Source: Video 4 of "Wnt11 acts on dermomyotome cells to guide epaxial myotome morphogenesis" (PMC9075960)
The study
The authors use live imaging, a mutant with altered dorsal trunk structures and molecular perturbations to study how the somites on the left and right of the neural tube extend dorsally during embryonic development.

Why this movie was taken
It follows cells of the dorsal trunk at a late stage of dorsal somite extension, in an otherwise wild-type Tg(zic1:GFP) embryo at 5.5 days post fertilization. GFP, shown in greyscale, is driven by the zic1 promoter and enhancers and marks dorsal somite cells; neural tube cells can also be labelled. Single panel, dorsal view, anterior to the left, 10th somite in the centre. The yellow arrowhead marks one representative cell of the type the authors call mesenchymal dermomyotome (DM) cells. Confocal z-stacks were taken every 10 min; the printed clock is in minutes and runs from 0 to 890. Scale bar 50 µm. Embryos were immobilised for imaging with α-bungarotoxin mRNA.

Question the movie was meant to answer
How do the marked cell and others like it behave over this period, in shape, position and relation to their neighbours?

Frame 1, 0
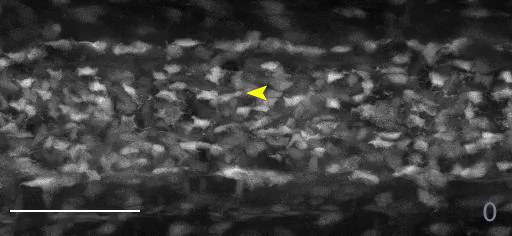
This is the dorsal midline of the medaka trunk, where the left and right somites are extending over the neural tube to form the epaxial muscle. The dermomyotome, the epithelial sheet on the outer face of each somite, supplies muscle and connective-tissue precursors. In the dorsal somite, the transcription factor Zic1 maintains dorsal identity. Its GFP reporter fills dorsal somite cells, but can also label the neural tube beneath, so GFP alone does not identify a cell here. The experiment asks how mesenchymal DM cells, which are less tightly joined than an epithelium, move and change shape late in this extension.

Two rows of bright cells elongated along the body axis, roughly 45–50 µm apart, probably mark the dorsal edges of the two somites, which have not met. Between them lie many GFP-positive cells of varied brightness: small compact ones, spindles, and dimmer, rounder profiles that may be neural tube cells at or below this level. The marked cell is a slender spindle within this field, nearer one somite edge than the other and close to labelled neighbours. No long protrusions stand out, though fine ones could be lost in such crowding. Whether these cells migrate, mix or hold their places cannot be judged from one time point.

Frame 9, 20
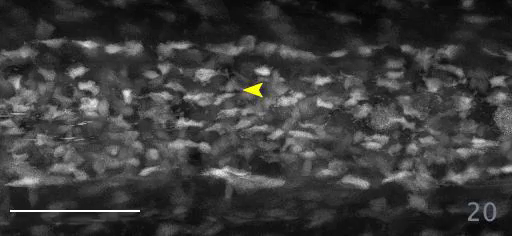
The dorsal cells mostly hold their places over these 20 minutes, keeping the same neighbours while adjusting their outlines slightly. The marked cell remains a slender spindle directly behind the same brighter cell. Both moved a few micrometres anteriorly, but so did the somite-edge cells and most of the field, so this is bulk drift of the embryo or tissue rather than migration.

Small shape changes fit a loosely joined, mesenchymal population. The bright neighbour goes from a compact block to a broader, more tapered outline, and a cell between it and the nearer somite edge goes from upright to rounder. Such changes probably reflect actin remodelling at contacts, though cells shifting in depth could look similar. The thin parallel streaks at clock 10 are motion during scanning, not protrusions.

The two presumed somite edges remain about as far apart as before, so any closure is too slow to register yet.

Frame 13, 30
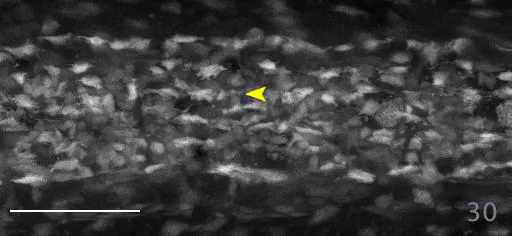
The dorsal cells remodel their outlines again without exchanging places. Almost everything, somite edges included, moves about 2 µm posteriorly and slightly sideways together, roughly reversing the earlier anterior shift; this supports the reading of whole-embryo or tissue drift rather than migration.

Against that shared shift, individual cells change in different ways. Behind the marked cell, a tapered bright cell draws in to a compact body with a short tail, and a short oblique spindle nearer the midline becomes rounder. Farther back, a blocky profile becomes a longer, tapered one, though two overlapping cells could give this look. Longer spindles nearby keep their shape. Such unsynchronised shortening and stretching suggests each mesenchymal cell extends and retracts by its own actin turnover, probably gripping neighbours only loosely.

The marked cell is now much dimmer against its surroundings, so its shape cannot be read; a small change in depth is likelier than loss of zic1 reporter in 10 minutes. The somite edges show no clear approach.

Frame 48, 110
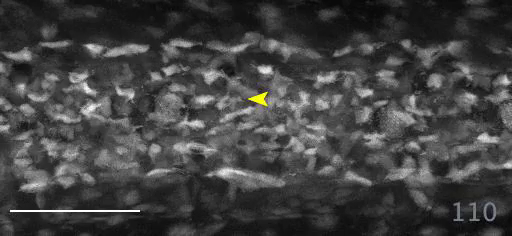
The dorsal cells between the somite edges remodel strongly over these 80 minutes but move little relative to one another. Toward the anterior end, an upright bright cell near the midline becomes triangular by about 80–90 minutes, then a thin, curved body. A nearby blocky cell, by contrast, stretches obliquely and then turns irregular and branched. Pointed corners and short processes now show on several cells, and some curve around dimmer rounded neighbours. This fits mesenchymal cells probing and repeatedly remaking contacts, probably through local actin assembly and contraction, though overlap in depth could exaggerate some shapes.

The marked cell is readable again as a short, irregular body, still behind the same bright neighbour. Its return supports a change in depth, rather than reporter loss, behind its dimming at 30.

The somite-edge cells stay elongated, with no clear approach. Large, round speckled profiles stand out more near the midline; they may be another cell type, possibly autofluorescent pigment cells.

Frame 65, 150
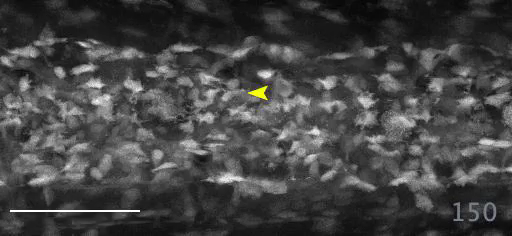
The marked mesenchymal cell goes through a contraction and re-extension while staying in its neighbourhood. Its short, irregular body rounds up by about 120–130, then lengthens along the body axis into a tapered spindle by 140. Just toward the midline, an oblique spindle does the opposite, shortening to about half its visible length between 110 and 130, though overlapping cells could exaggerate this. Neighbours thus extend and retract out of step, supporting locally controlled actin protrusion and contraction rather than one coordinated pull. A compact bright cell near the closer somite edge barely alters, so remodelling is uneven across the population.

Between 140 and 150 many outlines change at once, especially anteriorly, and the marked cell looks broader with a thin posterior tip. So abrupt a change probably includes a tissue shift in depth, making individual shape changes at 150 less certain.

The somite edges remain about 50 µm apart, so this remodelling has not yet brought visible closure.

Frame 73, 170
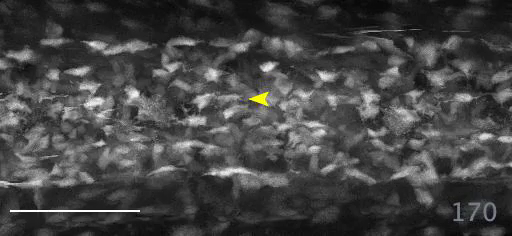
The marked mesenchymal cell narrows into a straight, slender spindle along the body axis, recovering from the broad shape at 150 while staying behind the same bright neighbour. That neighbour goes from an irregular profile to a compact, angular one, so the pair keeps its order while both reshape, as expected of cells that stay in loose contact and remodel locally.

Between 150 and 160, the pair and a spindle just midline-ward shift together, a few micrometres away from the compact bright cell near the closer edge. Beyond this first step they move with the rest of the field. Such a brief, shared shift is more likely tissue tilt or a change in imaged depth than active migration.

On the opposite somite edge, a bright cell lengthens along the body axis, with thin tapered ends, perhaps spreading along the somite border. The edges remain about 50 µm apart, so closure is still not measurable.

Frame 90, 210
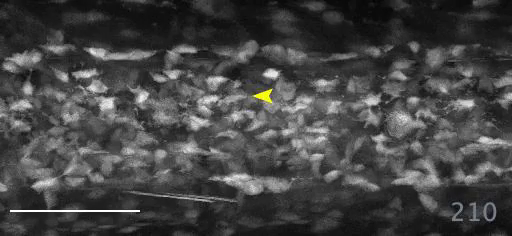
The mesenchymal cells keep probing their surroundings, and protrusions are now clearer. Toward the anterior, a bright cell beside a speckled round profile goes from compact to an oblique wedge with a pointed tip by 180. It draws in to a blunt form at 190, tapers again at 200, and by 210 has a compact body with a forked thin process. Its anterior neighbour meanwhile becomes blocky. Repeated extension and withdrawal with little displacement fits actin-driven exploration of contacts rather than directed migration.

Dark patches crossed by fine branched processes beside the speckled profiles also change shape. They could be remodelled gaps between cells or light-absorbing pigment cells; GFP cannot separate these.

The marked cell stays behind its bright neighbour, its outline varying modestly. Between 200 and 210 the field shifts sideways, but this pair lags by about 3 µm, returning toward the compact cell near the closer edge. That reversal supports tilt or depth change as the cause of the earlier shift. The edges remain about 50 µm apart.

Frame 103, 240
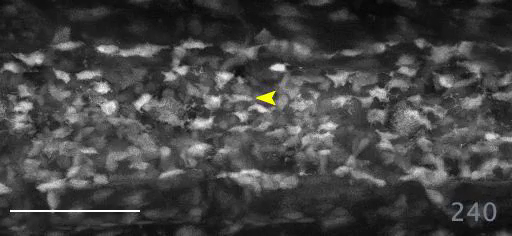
The marked mesenchymal cell keeps reshaping in place: its oblique spindle bends with a broader anterior end at 220, tapers by 230 and lies straight along the body axis at 240. Its bright anterior neighbour turns blocky, then triangular, then compact, so the pair still changes shape out of step while keeping its order. A slightly clearer gap between them suggests that any contact is loose, though fine processes may be too dim to see.

Just midline-ward, a curved, elongated profile seen at 220–230 resolves by 240 into a compact, pointed body and a separate spindle. Two overlapping cells drawing apart is the likelier reading; division is possible, but no rounding or cleavage furrow is evident.

On the closer somite edge, a rounded, bulging cell at 220 is dimmer at 230 and by 240 is a cornered body lying a few micrometres farther back, just outside the row, with flatter cells left behind. It probably slips over or out of the row, though a change in depth could look the same. The edges remain about 50 µm apart, so cell activity continues without measurable closure.

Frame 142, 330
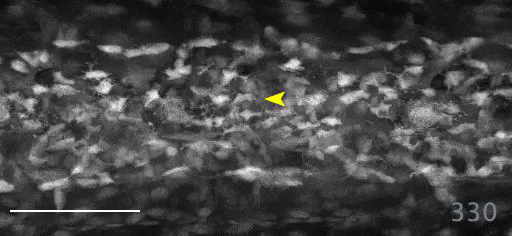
The mesenchymal DM cells keep changing shape in place. The marked cell is straight at 250, irregular at 270, then arches into a longer band by 280–300, probably bending around a dimmer neighbour. It broadens at 310 and is shorter by 330. Nearby cells stay close, so it bends and shortens without leaving its neighbourhood.

Just posterior to it, a bright profile becomes C-shaped around a dark centre at 280–310, then a filled, irregular body by 330. One cell may be wrapping a neighbour or gap and then letting go, though two overlapping cells could look the same. The compact bright cell near the closer edge, quiet earlier, turns triangular by 300, flattens at 310, and is broader with pointed corners at 330, so a cell's activity varies over time.

Between 310 and 330, cells and edges shift about 3 µm posteriorly together, which is drift. The edges remain about 50 µm apart: remodelling continues without measurable closure.

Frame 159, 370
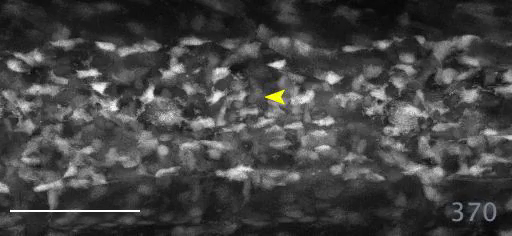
The mesenchymal DM cells keep bending and probing in place while the tissue drifts. The marked cell re-forms its arched band at 350–360, then by 370 becomes a dimmer, steeper bent profile slanting toward the midline. Its bright anterior neighbour changes from a compact body to an oblique wedge, yet the pair stays together. Repeated arching suggests that the marked cell moulds itself around a dim neighbour, although overlap at 370 makes its outline uncertain.

The compact cell near the closer edge loses its broad, cornered form, flattens by 350 and is triangular again by 370, so it returns to an earlier shape rather than progressing to a new one.

Posteriorly, the large speckled profile draws in its posterior side, mostly by 340, and becomes more compact. Beside it, a flat profile gives way to an upright one that tapers to a point by 360–370. This is probably a cell extending into nearby space, or one rising into view.

Cells and edges shift about 3 µm anteriorly together, undoing most of the earlier drift. The edges remain about 50 µm apart.

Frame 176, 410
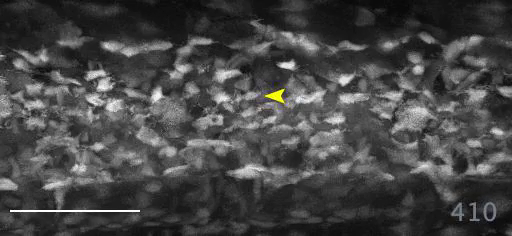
The mesenchymal DM cells continue to extend and retract processes without leaving their neighbours. The clearest is the bright cell capping the anterior speckled profile: by 380 it has a straight, thin process several micrometres long, reaching anteriorly and midline-ward, still present at 400 and gone by 410. It lasts about 20–30 minutes, fitting actin-driven extension and withdrawal.

The marked cell gives up its steep, bent profile by 380–390 and by 410 is a short, dim, oblique body behind its bright neighbour. That neighbour turns compact, then pointed at 400, then blocky. Any hold on the dim cell it seemed to mould around is therefore temporary, though overlap still limits the outline.

Farther posteriorly, a perforated profile resolves by 380 into a bright spindle and a dimmer, broader body, so it was probably two overlapping cells. The speckled profile beside them draws out a sharp process by 390 that is blunter at 410, so whatever its identity, it behaves as a motile cell or has one lying over it. Next to it, a cell thins into a crescent around a dark, round space, perhaps wrapping an unlabelled neighbour.

A shared posterior shift of about 3 µm, mostly after 400, is drift; the edges remain about 50 µm apart.

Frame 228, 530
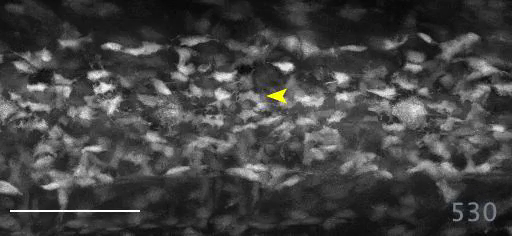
The mesenchymal DM cells keep protruding and reorienting, and the marked cell's neighbourhood keeps its order over two hours. The marked cell stretches into a spindle by 430, is broader with pointed corners at 450–470, flattens by 490, and at 530 is a dim, axially drawn-out body. Its bright neighbour turns oblique, blocky, then thin-cornered by 510 and compact again, still just anterior. Such cycling without net travel probably reflects local actin turnover at weak, renewable contacts.

Other cells change orientation, and one is also changing place. The bright cell capping the anterior speckled profile stays compact until 510, then is an oblique spindle at 530. Measured against the surrounding tissue, it has crept roughly 7 µm posteriorly since 0, while the compact cell near the closer edge has stayed put. A long axial band nearer the far edge becomes shorter and arched. On that edge, one profile resolves into two tapered ones, by overlapping cells separating or possibly division.

The posterior speckled profile rounds up, losing its sharp process, so that process was temporary or belonged to an overlying cell.

Drift of about 2 µm anteriorly until 470 reverses by 530; the edges remain about 50 µm apart.

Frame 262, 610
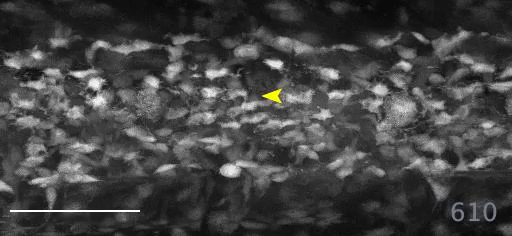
The mesenchymal DM cells keep extending and withdrawing processes in place, and several finish this interval more compact. The cell capping the anterior speckled profile thins into an arch over a dark space at 580, yet is nearly the same oblique spindle at 570 and at 590, and is rounder by 610. If real, this is a complete extension and recovery within 20 minutes, but it rests on a single time point, so displaced slices remain possible. Two bright cells just anterior to it pass through cornered, star-like shapes and also draw in by 610.

On the far somite edge, a tapered axial cell shortens at 600 and at 610 is a bright, round body about 8 µm across. The cell may be rounding for mitosis, but it has not divided, and simple retraction would look the same. Near the closer edge, another irregular cell also draws in to a rounded block by 610.

The marked cell is irregular at 550, then hard to separate from a band just midline-ward. On the nearer edge, a cell develops a hooked process curving inward. The edges remain just under 50 µm apart despite about 3–4 µm of shared anterior drift.

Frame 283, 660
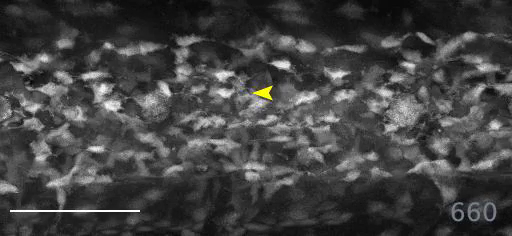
A cell on the far somite edge has probably divided. Its bright round body at 610 gives way by 620 to two profiles about 7 µm apart: a low, dimmer one in front and a compact, lobed one behind. A flat cell already overlying that spot stays unchanged, and total brightness there falls by less than a tenth from 610 to 620, as expected if one cell's GFP were shared between two. The rear body becomes compact by 660, stacked beside the flat cell. No furrow is caught at 10-minute sampling, so retraction and respreading remain possible. Near the closer edge, another cell is round at 620 but branched again by 630 with no clear pair, so rounding alone does not prove division.

Elsewhere the mesenchymal DM cells cycle through protrusion and retraction. The marked cell goes from a short, irregular body to a thin, arched axial band by 620, broadens with ragged processes at 640, then is dim and hard to outline by 660, with its bright anterior neighbour still beside it. The next cell toward the nearer edge draws out obliquely at 620 and is compact again by 640. On the nearer edge, the hooked process withdraws by about 640, so it was a passing probe. The edges remain just under 50 µm apart, despite about 2–3 µm of shared posterior drift.

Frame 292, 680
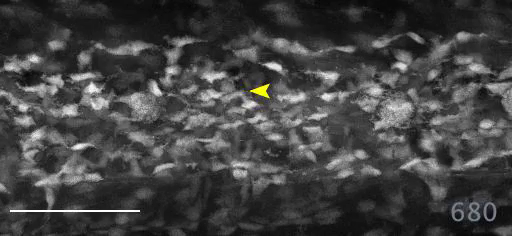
The mesenchymal DM cells shape themselves around their dim neighbours. Toward the anterior, a short, compact bright cell near the far somite edge grows thin tips at both ends by 670 and by 680 is a curved spindle over a dark, round profile. Just anterior to it, a blocky cell becomes crescent-like beside similar dark profiles. Both probably spread by actin-driven protrusion along unlabelled or weakly labelled cells, though the dark spaces could be gaps. Closer to the midline, an upright bright cell rounds up at 670, then becomes triangular with fine corner processes, so neighbours still remodel out of step.

On the nearer edge, posterior cells look thinner and more continuous, as if stretching along the border, though overlap could join them. On the far edge, the outer body of the stacked pair, the probable daughter of the rounded cell, stays compact beside the older flat cell, so it has not yet respread.

The marked cell cannot be outlined confidently among short, flat neighbours. Shared anterior drift is about 3–4 µm, and the edges remain just under 50 µm apart.

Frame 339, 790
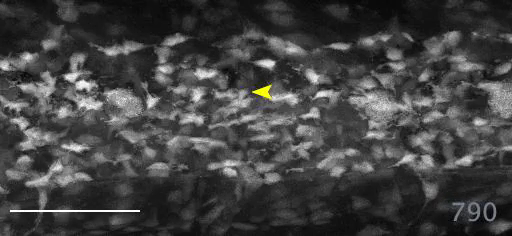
One mesenchymal DM cell near the anterior speckled profile both remodels and has changed place. It is the bright cell that earlier capped the profile's anterior side: a compact oblique rod until about 730, it grows a thin tail by 750, stands upright and slender at 770, and by 790 has a triangular body with fine processes, one reaching toward the nearer edge. It now lies behind the profile. Relative to the surrounding tissue it has moved about 10 µm posteriorly and 5 µm toward the midline since 0, while the bright cells beyond it have stayed within about 3 µm. It has probably crawled, though pushing by neighbours could help.

The speckled profile goes the other way. It draws out a blunt anterior wedge at 710, and its body then lies about 4 µm closer to the bright cells ahead, covering the dark space between them. This is over and above the shared anterior drift of about 3 µm, so it probably moves over the DM cells. The posterior speckled profile becomes irregular and cornered by 790.

The marked cell is tentatively readable as a ragged, oblique body. Just midline-ward, short profiles give way to long, parallel axial ones, by stretching, overlap or a deeper layer coming into view. The edges remain just under 50 µm apart.

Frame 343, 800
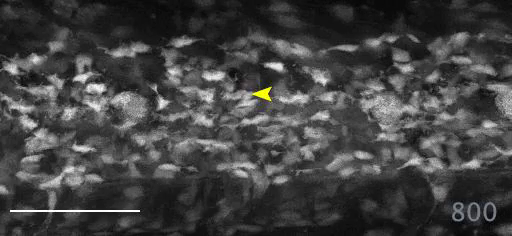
The mesenchymal DM cells continue to reshape within their neighbourhoods while the whole field drifts about 3–4 µm posteriorly. Ahead of the anterior speckled profile, one lobed bright cell narrows into an oblique body and another, arched at 790, becomes a compact block. Farther anteriorly, a cornered profile resolves into a small oblique body and a flat band, probably overlapping cells. The triangular cell behind the speckled profile keeps its fine upright process, so not every protrusion is withdrawn within 10 minutes.

The speckled profile changes from an oblique oval to a rounder body and lags the drift by about 2 µm, widening its separation from the triangular cell. This modestly supports independent anterior movement, though tilt or depth could contribute. A thin profile now curves along its nearer side, probably a neighbour bending around it. The posterior speckled profile also looks rounder and less cornered.

The marked cell remains hard to separate from flat neighbours, and the edges stay just under 50 µm apart.

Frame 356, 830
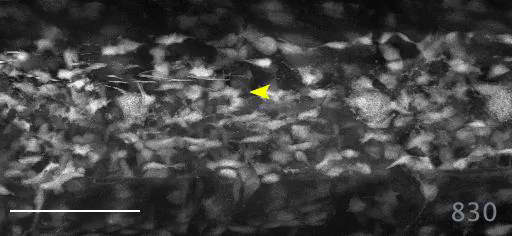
The mesenchymal DM cells keep holding and remaking processes as neighbours come into apparent contact. The triangular cell behind the anterior speckled profile has now kept its upright process for at least 40 minutes, thin and straight at 820; some protrusions therefore last well beyond the 10–20 minutes seen elsewhere, perhaps because the tip is anchored.

Between 820 and 830, most cells drift anteriorly, but the speckled profile moves slightly the opposite way, becomes blocky and meets or overlaps the triangular cell. Motion streaks cross this area at 830, so slices displaced during the scan probably explain the jump and the apparent contact.

Just ahead, two bright cells arch around a dark space at 810 and are compact bodies by 820. The marked cell, still only tentatively readable, looks broad at 820 and hooked at 830. Anterior drift totals about 4–5 µm, and the edges remain just under 50 µm apart.

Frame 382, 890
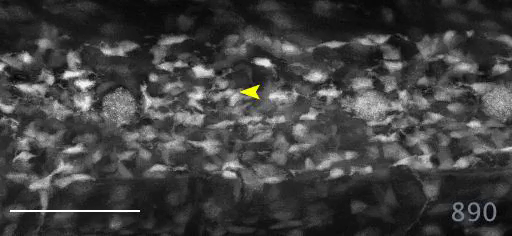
Most mesenchymal DM cells end the movie as they began, reshaping in place. Ahead of the anterior speckled profile, the rearmost of three bright cells stacked across the axis is cornered at 840, compact at 850, cup-shaped at 860, then blocky and finally upright. Its neighbours keep their order, and the flat one in the stack retains fine end processes, so contacts seem to be adjusted rather than exchanged.

By 840 the speckled profile is back about 5 µm anteriorly, again separated from the triangular cell, while nearby cells barely move. The apparent contact and reversal at 830 were therefore mainly scan displacement. It then stays round and in place, while the triangular cell keeps a thin upright process, now held for roughly 100 minutes.

The marked cell remains a small, irregular body. Once drift is removed, its marker ends within about 1 µm of where it began, whereas the triangular cell has moved about 12 µm and changed sides of the speckled profile. Staying put is thus common but not universal. The edges are still just under 50 µm apart: over 890 minutes, protrusive activity brings no visible closure. It may instead knit a loose, connected layer across the midline.

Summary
Between the left and right somites, over the neural tube, Zic1-reporter-positive mesenchymal dermomyotome (DM) cells form a crowded, loosely joined population. Each cell extends, bends and retracts out of step with its neighbours, probably through local actin turnover at renewable contacts. At 0 the marked cell is a slender spindle behind a brighter cell. It rounds at 120–130, re-forms a straight spindle by 170, arches at 280–300 and 350–360, and is steep and dim at 370. From about 550 it is often hard to outline, and it ends at 890 as a small irregular body. Once drift is removed, its marker ends within about 1 µm of its start. One bright cell does travel: it caps the anterior speckled profile early on, moves about 12 µm posteriorly and midline-ward, and ends behind the profile. Processes last from 10–20 minutes to more than 100 (the same cell, 770–890). On the far edge, a cell rounds at 610 and is replaced by two bodies at 620, so it probably divided. The elongated rows I took as somite edges stay just under 50 µm apart. Their identity is inferred, so steady spacing does not prove that dorsal extension has stopped.

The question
The movie answers this partly. The marked cell and most cells like it change shape repeatedly, mainly among small spindle, cornered and compact forms (0, 170, 370, 890), and send out short processes (180–210, 380–400, 770–890). Most keep their order and make little net progress, and none visibly migrates in a shared direction; the cell that moved 12 µm shows that neighbours can still be exchanged. Neighbours stay close and probably touch, but cytoplasmic GFP cannot show junctions. In the companion movie at 4.5 days, bright cells over the neural tube are few at first, so this crowded layer has probably been built in between. Crowding, depth shifts and 10-minute sampling limit single-cell tracking, especially for the marked cell after 550. The movie cannot show which somite each cell came from, its fate or what the protrusions do. In chick, cells leaving the medial dermomyotome settle over the neural tube as dermis precursors (PMC3966816), so muscle is not the only possible fate.

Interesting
1. The large speckled cells become rounder and sharper between 0 and 890. They could be leucophores, which in medaka fluoresce through GFP filters and are aligned on the dorsal midline by 7 days (PMC3974636); moderate confidence. At 4.5 days some twenty speckled cells lie scattered over a similar field, more than leucophores alone may explain. Image non-transgenic siblings and leucophore-deficient mutants, with spectral separation of GFP.

2. The anterior speckled cell shifts about 12 µm anteriorly over the tissue after about 400, and the posterior one roughly 9 µm, mostly after 600, so they stay about 95 µm apart. The travelling DM cell goes the opposite way. Their layer may slide over the DM cells, or each may crawl; tilt alone is unlikely, because nearby DM cells hold their places. Moderate confidence in the movement, low in the cause. Track skin, pigment and DM cells with separate labels in full z-stacks.

3. On the far edge, three labelled processes point away from the midline at roughly 74 µm intervals and keep their places throughout, unlike the short-lived protrusions. They may lie along somite boundaries and belong to connective-tissue or tendon precursors; in zebrafish, tenocytes at muscle boundaries send long processes between somites (PMC6235400). High confidence in the spacing, low in the identity. Add membrane, boundary-matrix and tendon markers, then trace single photoconverted cells.

